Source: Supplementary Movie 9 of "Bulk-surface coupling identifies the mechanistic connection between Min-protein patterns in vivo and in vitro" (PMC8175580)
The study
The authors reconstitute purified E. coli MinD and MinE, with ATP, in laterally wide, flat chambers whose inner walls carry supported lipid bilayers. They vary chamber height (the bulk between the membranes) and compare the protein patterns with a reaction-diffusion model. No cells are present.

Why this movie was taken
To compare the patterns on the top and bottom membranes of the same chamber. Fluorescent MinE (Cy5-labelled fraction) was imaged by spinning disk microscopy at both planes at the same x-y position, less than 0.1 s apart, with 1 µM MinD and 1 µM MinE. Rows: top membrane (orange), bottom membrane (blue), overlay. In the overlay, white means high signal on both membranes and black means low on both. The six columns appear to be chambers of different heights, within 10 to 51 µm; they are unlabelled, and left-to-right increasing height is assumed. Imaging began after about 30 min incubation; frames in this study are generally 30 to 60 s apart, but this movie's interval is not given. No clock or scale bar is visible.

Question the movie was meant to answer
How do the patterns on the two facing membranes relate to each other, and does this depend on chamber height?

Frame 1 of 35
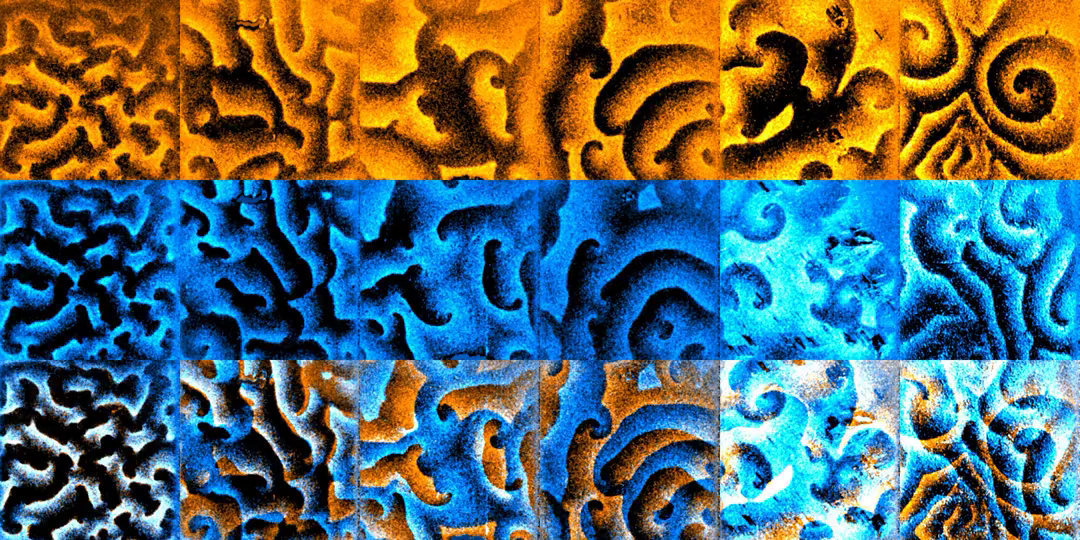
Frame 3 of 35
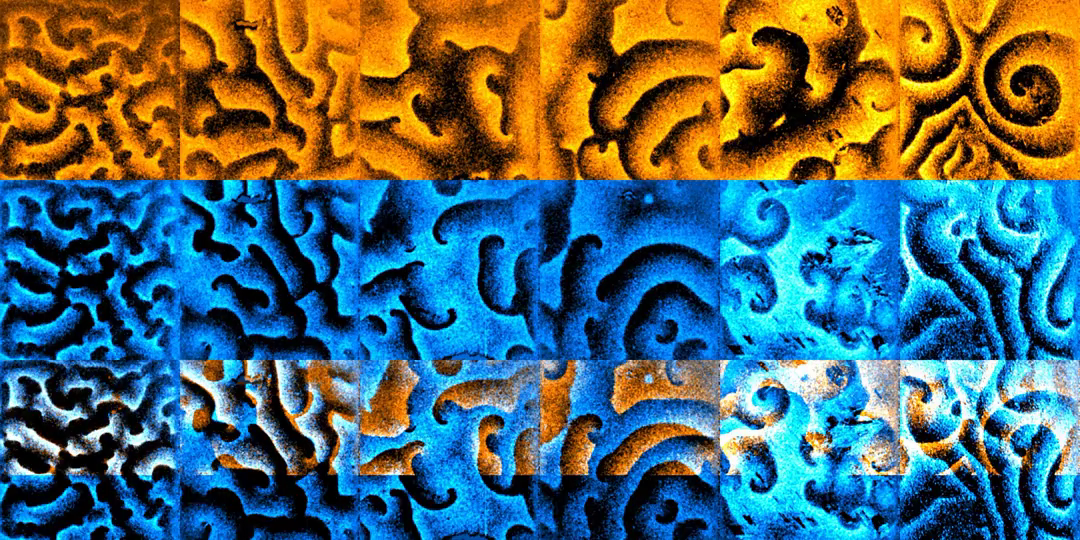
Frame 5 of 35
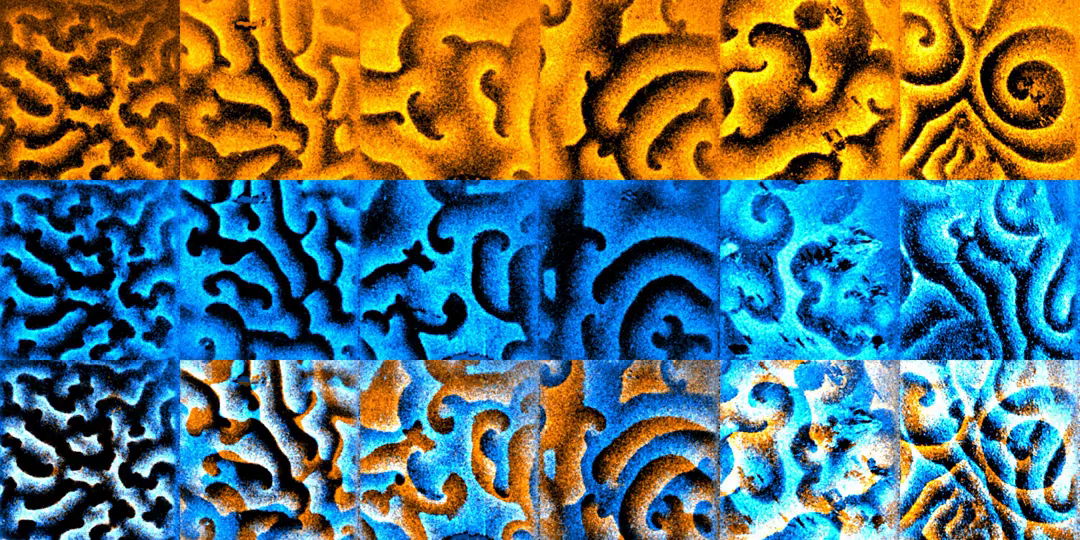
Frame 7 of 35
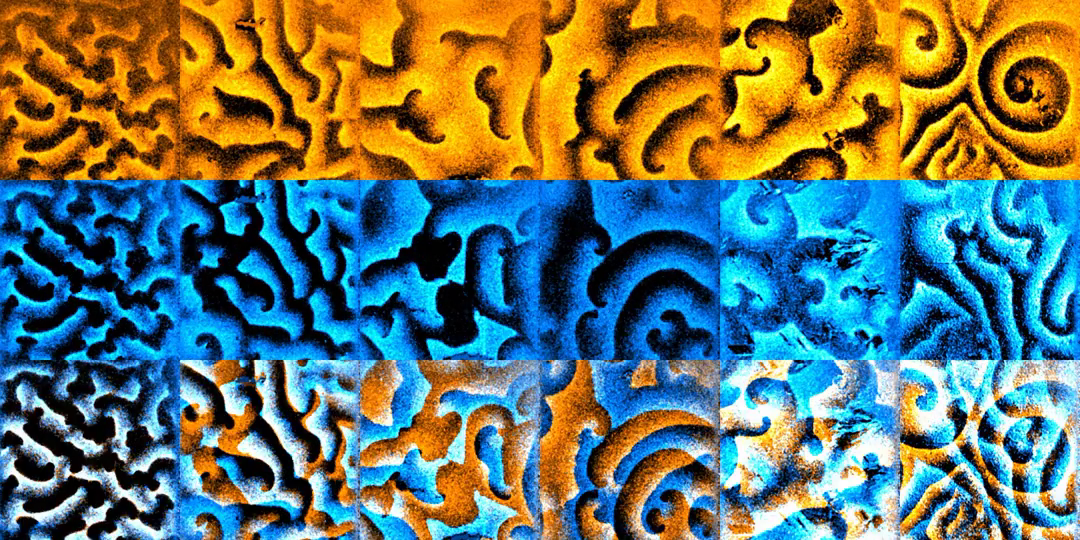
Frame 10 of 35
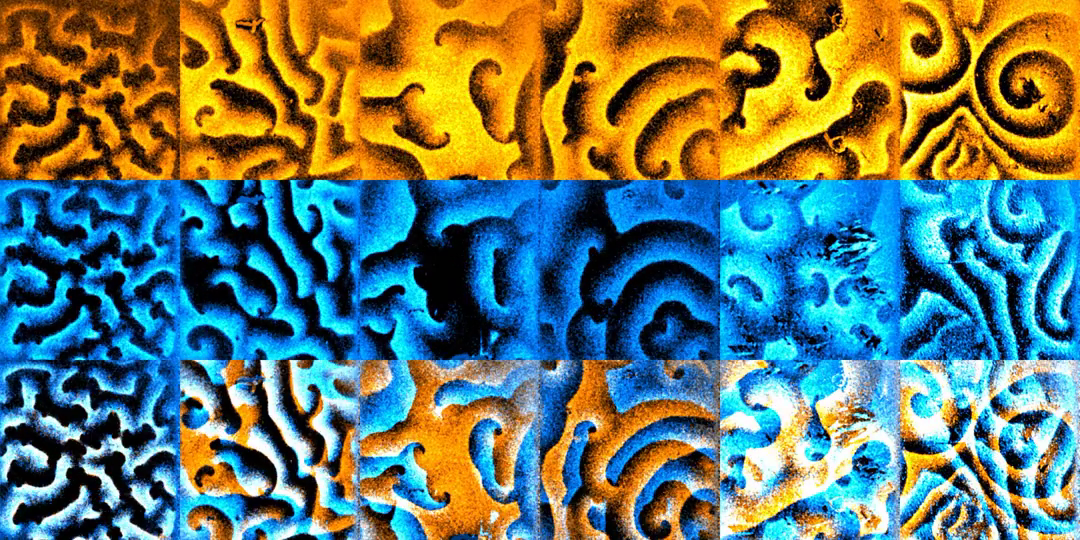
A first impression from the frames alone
In-phase bands and opposed blocks persist side by side at one nominal height. The overlay repeatedly shows bands high on both membranes next to blocks high on only one, and blocks reappear when the bottom's depleted lobes join (about frames 6-10 and 19-24). The phase difference must jump or slip across the border between these domains, yet the borders last about two cycles. That could mean two stable coupled states at one height, with a slow domain wall between them. A height gradient or slow relaxation would look similar.

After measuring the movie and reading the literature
Facing membranes agree here, oppose next door
In the one 21 µm chamber filmed, Min protein waves on the two facing membranes keep step in some areas and alternate in neighbouring areas for about two cycles; the source paper already reports this, and my measurements add only that the borders are mostly smooth phase turns and that, in this chamber, in-step areas carry shorter waves.

Min proteins cycle between membranes and the fluid between them. If protein is carried sideways, facing membranes keep step; if it is carried across the gap, they alternate. One of the six chambers here, at 21 µm, shows large areas of both.

Some things cannot be tested with this movie: height across this field, long-term stability, and hysteresis.

The observation is confirmed. In column 2, 37% of the field is strongly correlated between membranes and 30% anticorrelated, and the two halves of the movie give matching maps (r=0.85). The phase difference prefers zero and half a cycle beyond 200 of 200 surrogates; the 51 µm chamber shows no preference. The one-sided blocks in frames 6-10 and 19-24 recur about one period apart, as expected for one half of an antiphase cycle.

The interpretation is partly supported. The areas change little, 0.45 to 0.42 in-phase and 0.22 to 0.25 antiphase, while borders shift a few pixels. But only about 2.4 cycles are seen, and the decoupled 51 µm chamber also keeps its phase pattern, because each membrane repeats itself. Slow replacement is therefore open. Continuous slipping is not needed: periods are nearly equal in the two domains, wall amplitude is 0.91-0.94 of in-phase amplitude, and 2.7% of pixels show a net slip. A simple tilt explains 13% of the map; local bumps are not excluded.

In this chamber in-phase areas carry shorter waves (about 29 against 41 px; rho 0.53, p=0.002). This holds in both halves of the movie and after realigning the planes, and the paper's simulation shows it strongly (rho 0.86). Against a general rule, the 10 µm chamber has the opposite sign (-0.55), the 51 µm chamber none, and in columns 3-5 antiphase only weakens. Realignment halves the trend in column 4, and gradient did not predict border motion in column 2. Cause is untested.

The source paper already reports the main finding. Fig 4F uses this chamber as its example of coexistence, and Fig 4E gives the two-peaked histogram. Supplementary Fig 7 and Movie 10 show it in simulation. Supplementary Fig 5 reaches either state from identical parameters, and Supplementary Fig 3 has the alternating mode favoured at long wavelength. The other nearest paper opened, PMC9388104, has neighbouring Min patterns set by an imposed height ramp. What is left is a measurement of borders and wavelengths in one chamber. A height map, longer filming and a gap raised then lowered would decide the rest.

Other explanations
These overlap with the main account and do not sum to 1.
1. Height variation sets the borders, about 15-20%. For: the gap is set by a screw press; no height map of this field is given. Against: a plane explains only 13% of the phase map; antiphase lies on both sides of the in-phase area. Local bumps or pinning are not excluded; untested.
2. Slow relaxation after injection, about 35%, compatible with the main account. For: borders drift, IoU 0.73. Against: in-phase area 0.45 to 0.42 and antiphase 0.22 to 0.25, a small change that favours antiphase; two cycles cannot exclude slow replacement.
3. Chance overlap of two independent periodic patterns, under 3% for column 2. For: column 6 also gives persistence and a U-shaped correlation histogram. Against: the phase-difference distribution exceeds 200 of 200 surrogates.
4. Continuous phase slip along borders, under 10%. Against: near-equal periods, wall amplitude 0.91-0.94 of in-phase, 2.7% net slips. Isolated local slips do occur.
5. Lateral misregistration of the planes, under 5% for the coexistence. Column 1 is best aligned at zero shift (0.96), column 2 at (2,2) px with little gain (0.29 to 0.33). It could contribute to the gradient trend in columns 3-5.
6. Bleed-through or display scaling, under 5%. Bleed-through would add in-phase signal and cannot make the antiphase areas. Saturation is 17-18% of column 2 pixels in the main channel; a monotonic stretch distorts amplitude, so amplitude values are less secure than phase.

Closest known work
PMC8175580 (source, opened): the nearest result; same chamber, same coexistence, same two-mode explanation. Left as new: measuring the borders, and the local wavelength comparison in one experimental chamber; the second is anticipated qualitatively by its Supplementary Figs 3 and 7.
PMC9388104 (opened, passages): Min patterns in a wedge flow cell with membranes on both sides; different pattern types side by side, with a sharp boundary, set by height. Same: neighbouring regimes. Differs: imposed height ramp; no top-bottom phase map in the passages read.
PMC9883515 (opened, keyword search only): flow-directed Min patterns; no match for the opposite-membrane terms.
PMC4923923 (search result only): multistable Min patterns in live shaped cells; different geometry.
PMC7616080 (search result only): flagella switching between in-phase and antiphase; unrelated system.
The search covers titles and abstracts of open papers only, so coupled chemical-layer work may be missed.

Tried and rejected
Correlation histogram as proof of two states: rejected, since decoupled column 6 gives a U-shape. Persistence as proof of locking: rejected for the same reason. Wall motion predicted by local gradient: not in column 2 (rho 0.09); column 4 -0.22. A general short-wave/in-phase rule: rejected, as column 1 is reversed (-0.55), column 6 null, columns 3-5 only weaken antiphase. Wave tips as the sole cause: in column 2 most tips are unpaired (16% within 6 px, 8% expected), so unpaired tips must seed phase-difference vortices, but the trend survives excluding 12 px around tips. Registration as the cause in column 2: rejected; in column 4 it halves the trend. Simulation analysis failed twice on crop and zero-amplitude pixels and was redone.

